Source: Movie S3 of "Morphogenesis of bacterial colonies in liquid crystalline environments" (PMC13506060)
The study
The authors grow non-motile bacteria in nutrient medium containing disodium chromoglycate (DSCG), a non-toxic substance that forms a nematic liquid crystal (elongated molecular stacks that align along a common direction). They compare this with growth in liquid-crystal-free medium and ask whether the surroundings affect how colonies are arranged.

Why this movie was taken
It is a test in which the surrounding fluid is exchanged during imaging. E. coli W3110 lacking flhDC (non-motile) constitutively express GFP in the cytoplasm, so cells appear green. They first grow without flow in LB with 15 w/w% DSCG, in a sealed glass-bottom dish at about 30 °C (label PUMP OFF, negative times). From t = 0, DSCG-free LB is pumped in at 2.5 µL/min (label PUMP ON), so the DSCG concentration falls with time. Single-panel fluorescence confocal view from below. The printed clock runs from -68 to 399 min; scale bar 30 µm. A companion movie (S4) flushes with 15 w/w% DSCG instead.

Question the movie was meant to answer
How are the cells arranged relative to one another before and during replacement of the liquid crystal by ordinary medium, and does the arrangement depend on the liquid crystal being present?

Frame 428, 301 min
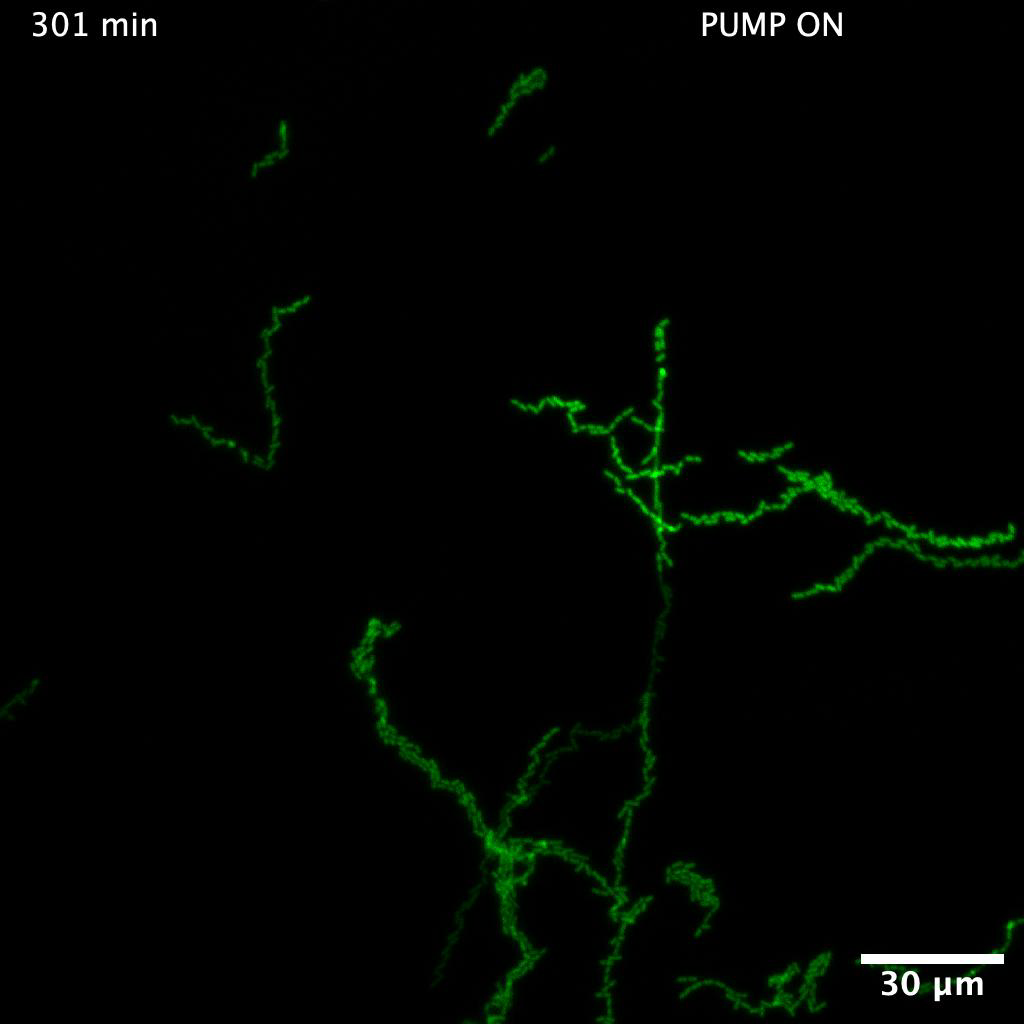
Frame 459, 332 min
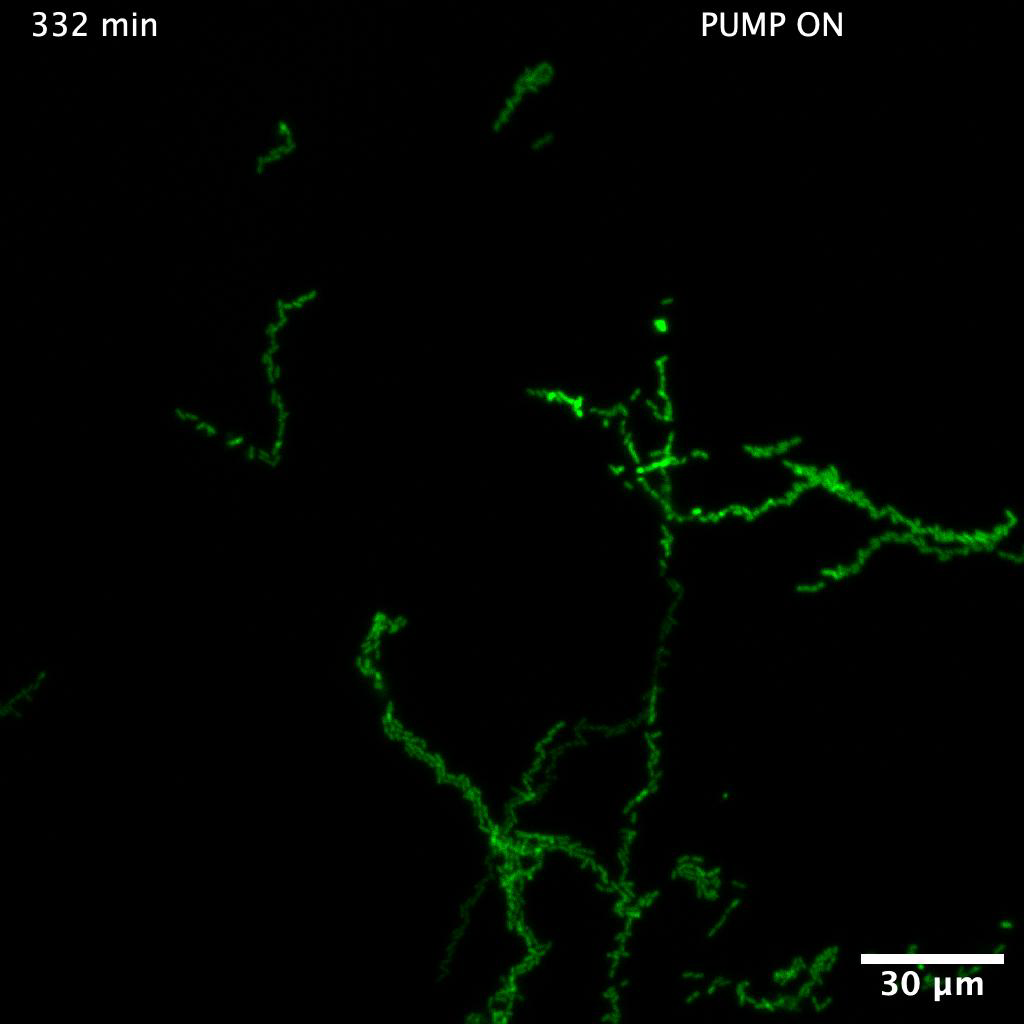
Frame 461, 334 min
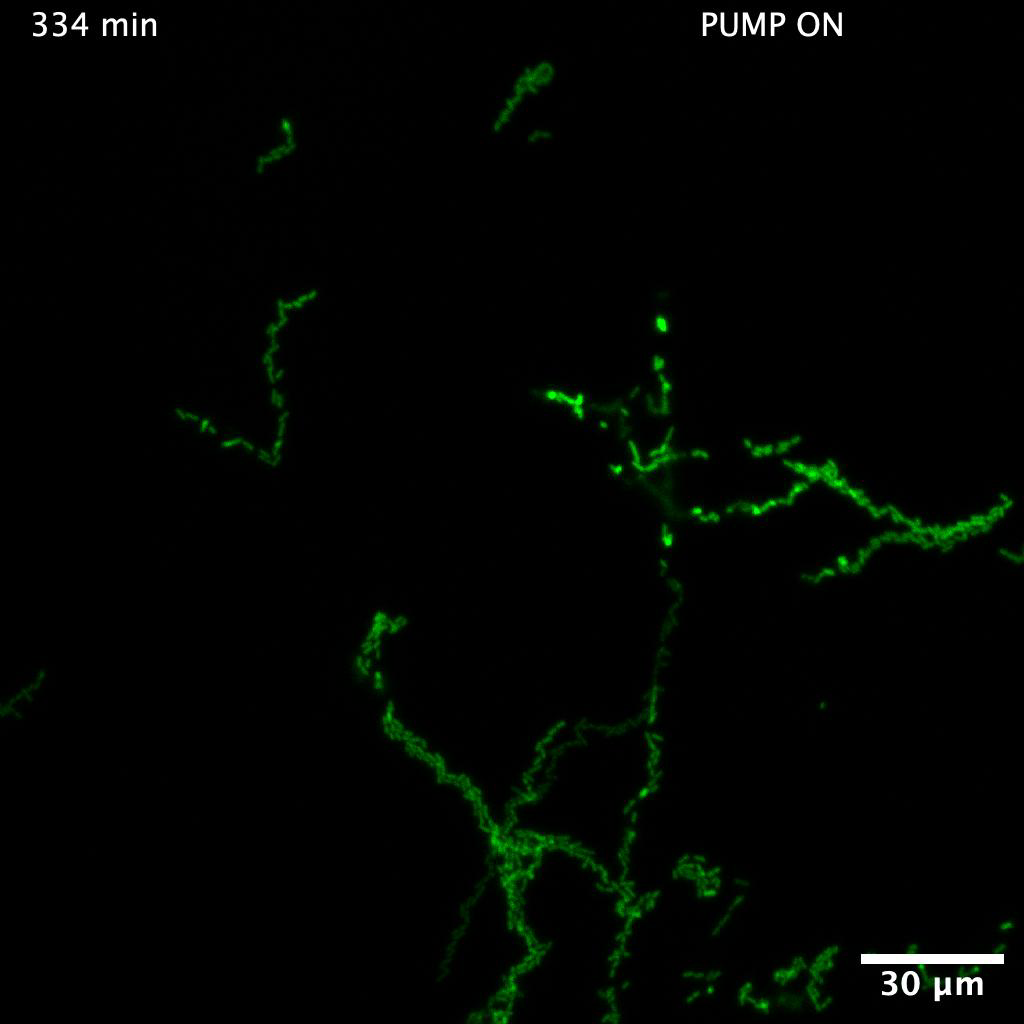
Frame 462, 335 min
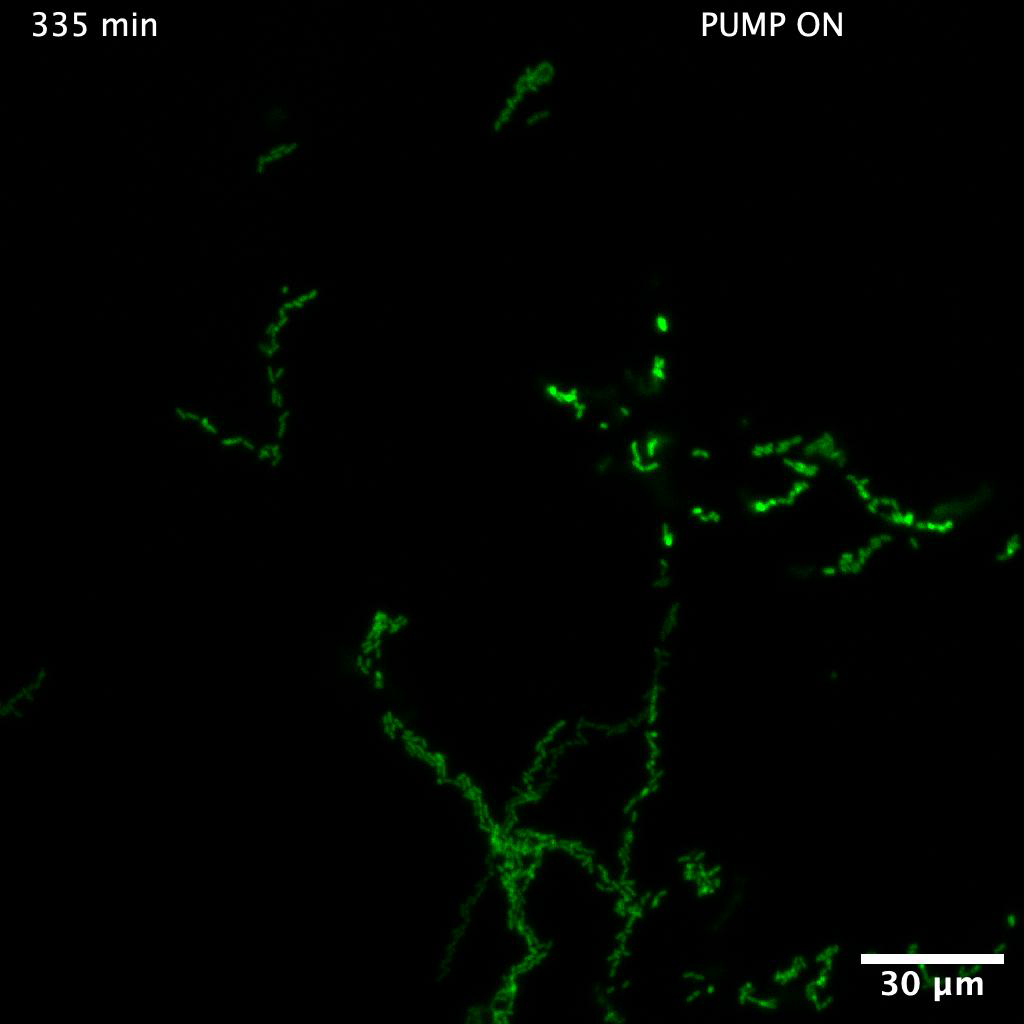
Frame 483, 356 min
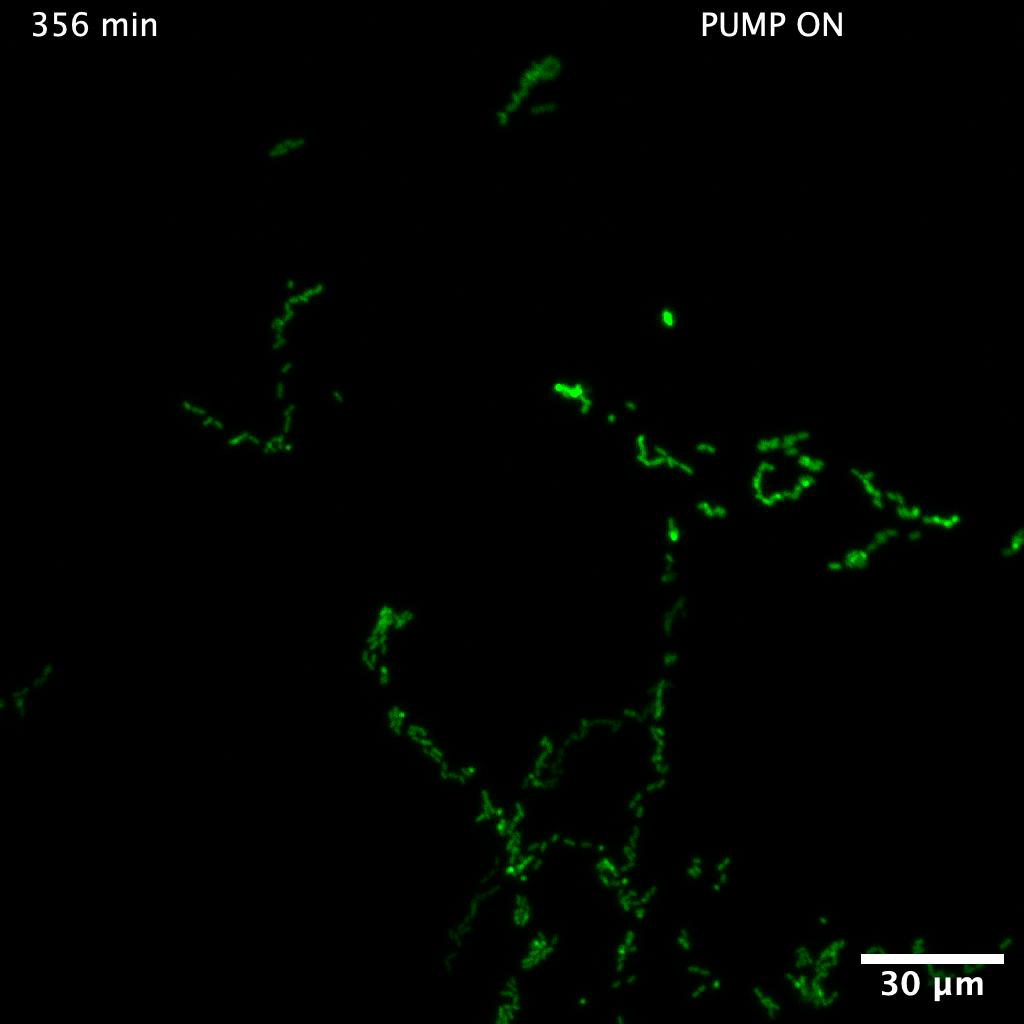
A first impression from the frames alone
Disassembly is abrupt and spreads in order from single files to the densest hub. Seen: after more than 100 min of slow change, gaps widen in the isolated V-shaped file by about 322 min, the crossing loosens at 327-334, the paired bundle splits within about a minute at 335, and the hub thins at 342-346. Such delays are long for small-molecule diffusion across this field, so a simple diffusing front is unlikely. Inference: as DSCG falls slowly, structures with few lateral contacts may fail first and those with many contacts last, as expected if a depletion-like attraction weakens. Pinning from 193 to about 330 min could rest partly on the same attraction to glass.

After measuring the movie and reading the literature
Settled bacterial chains partly break up, suddenly
In one movie in which ordinary medium replaced a liquid crystal, bacterial chains lay almost still on the glass for about 140 minutes, then about half of the tracked places along them came apart, nearly all within 16 minutes, in an order that crowding by neighbours did not explain.

What could not be tested: DSCG concentration and flow were not measured in this field, no polarised image accompanies it, and there is one flush movie. The cause of what follows is therefore open. 

In Movie S3, non-motile E. coli grow as end-to-end chains in a liquid crystal that is then replaced by plain LB. The first reader saw break-up that was sudden and ran from single files to the densest hub. 

The suddenness holds, but break-up is partial. Chains settle into focus at 186-189 min. For about 140 min they only crinkle, with area in the main regions changing by about 10%. No isolated moving spot is detected from 197 to 328 min; planted cells in those frames were recovered 140 of 140 times. Then 86 of 165 points lose their pattern, 76 of them at 330-346 min, while 79 never do. With DSCG kept constant (S4, one movie) nothing similar is seen. 

The proposed order does not hold. Parts of it are right: a few V-file gaps open early, the crossing loosens at 330-332, the bundle goes at 335, the hub at 343-345. But the V file's failures have a median of 341 min, in only 6 of 15 points, and thin files at the hub outlast it. Local width, a proxy for contacts, did not predict time in the upper (rho 0.12) or lower region (rho -0.02), and thin and thick places failed about equally often (31 of 41 and 21 of 29; 10 of 32 and 16 of 40). A dense clump failed at 337, before the hub. Against this, a dense clump at the top never failed, and at one threshold width had weak effects of opposite sign in the two regions. Small contact effects remain possible. 

At matched thickness the lower region failed 7-8 min later than the upper. Because the regions are one connected network and neighbouring points are not independent, this is a description of two places, not a tested law of position. 

Much of the loss is lift-off from the glass. I infer two stages: settling as liquid-crystal support is lost, then failure of a leftover hold. A change in flow is a strong rival, since separate pieces at the top broke at 334-335 together. 

The paper reports disintegration and residual adhesion; its Fig. 2B itself could not be opened. Dispersal of depletion aggregates on dilution is known (PMC9243289). What is left is a delayed, partial, sudden second step in one movie: a modest lead.

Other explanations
(a) Contact number sets the order (about 10%). For: the hub thins after the bundle; the dense top clump never fails (0 of 4). Against: no width effect in either region at the main threshold; equal failing fractions of thin and thick places; a dense clump failing at 337 (6 of 6); thin files outlasting the hub. Width is a proxy and a small effect is not excluded.
(b) Falling depletion-type attraction causes the late step, without contact ordering (about 30%, overlaps the best account). For: depletion aggregates of bacteria can disperse on dilution (PMC9243289). Against: 79 of 165 points stay on glass, so some hold does not depend on it; concentration unmeasured.
(c) A change in flow at 333-345 min with attachment unchanged (about 25%). For: several separate pieces at the top (upper-right, top-left short, a single cell) break at 334-335 together; stretches swing together. Against: V gaps and the crossing open earlier; two events. Only four scattered track links were found, so flow is untested.
(d) A smooth composition front (about 10%). For: regions differ in time at equal thickness. Against: no gradient within the upper region (rho 0.03 y, -0.03 x); the lower region does show an x trend (rho -0.43, p 0.03), which keeps it open.
(e) Focus or stage artefact (under 5%): drift smooth, apart from about 6 px over 452-467, and other files stay in focus in the same frames.

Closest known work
Nearest opened: PMC13506060 (source): same movie; chain disintegration and residual aggregates reported. Left as new: the plateau, the short window (76 of 86 failures in 330-346 min) and no contact ordering. PMC9243289 (passages opened): depletion aggregates of bacteria disperse when polymer is diluted unless other adhesion takes over. Same: dilution loosens aggregates. Differs: suspended P. aeruginosa with PEG or mucin/DNA, one tenfold dilution, no liquid crystal, no glass-bound chains, no timed delay. PMC6342521: abstract only, not opened. PMC6196481: attempted, not in the open collection.

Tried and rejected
Contact ordering: three thresholds, survivors ranked last, failing fractions, added effect; not supported, weak opposite-sign effects at one threshold. Per-component medians: only six other pieces besides the main network, too few for a component-level test. Flow from free-cell tracks: too few links. Growth side lead: thresholded area is nearly flat after settling, against 2172 to 10144 px in 120 min before and rising area in S4; bleaching and overlap bias it, so no claim, but changed cell state could confound adhesion.

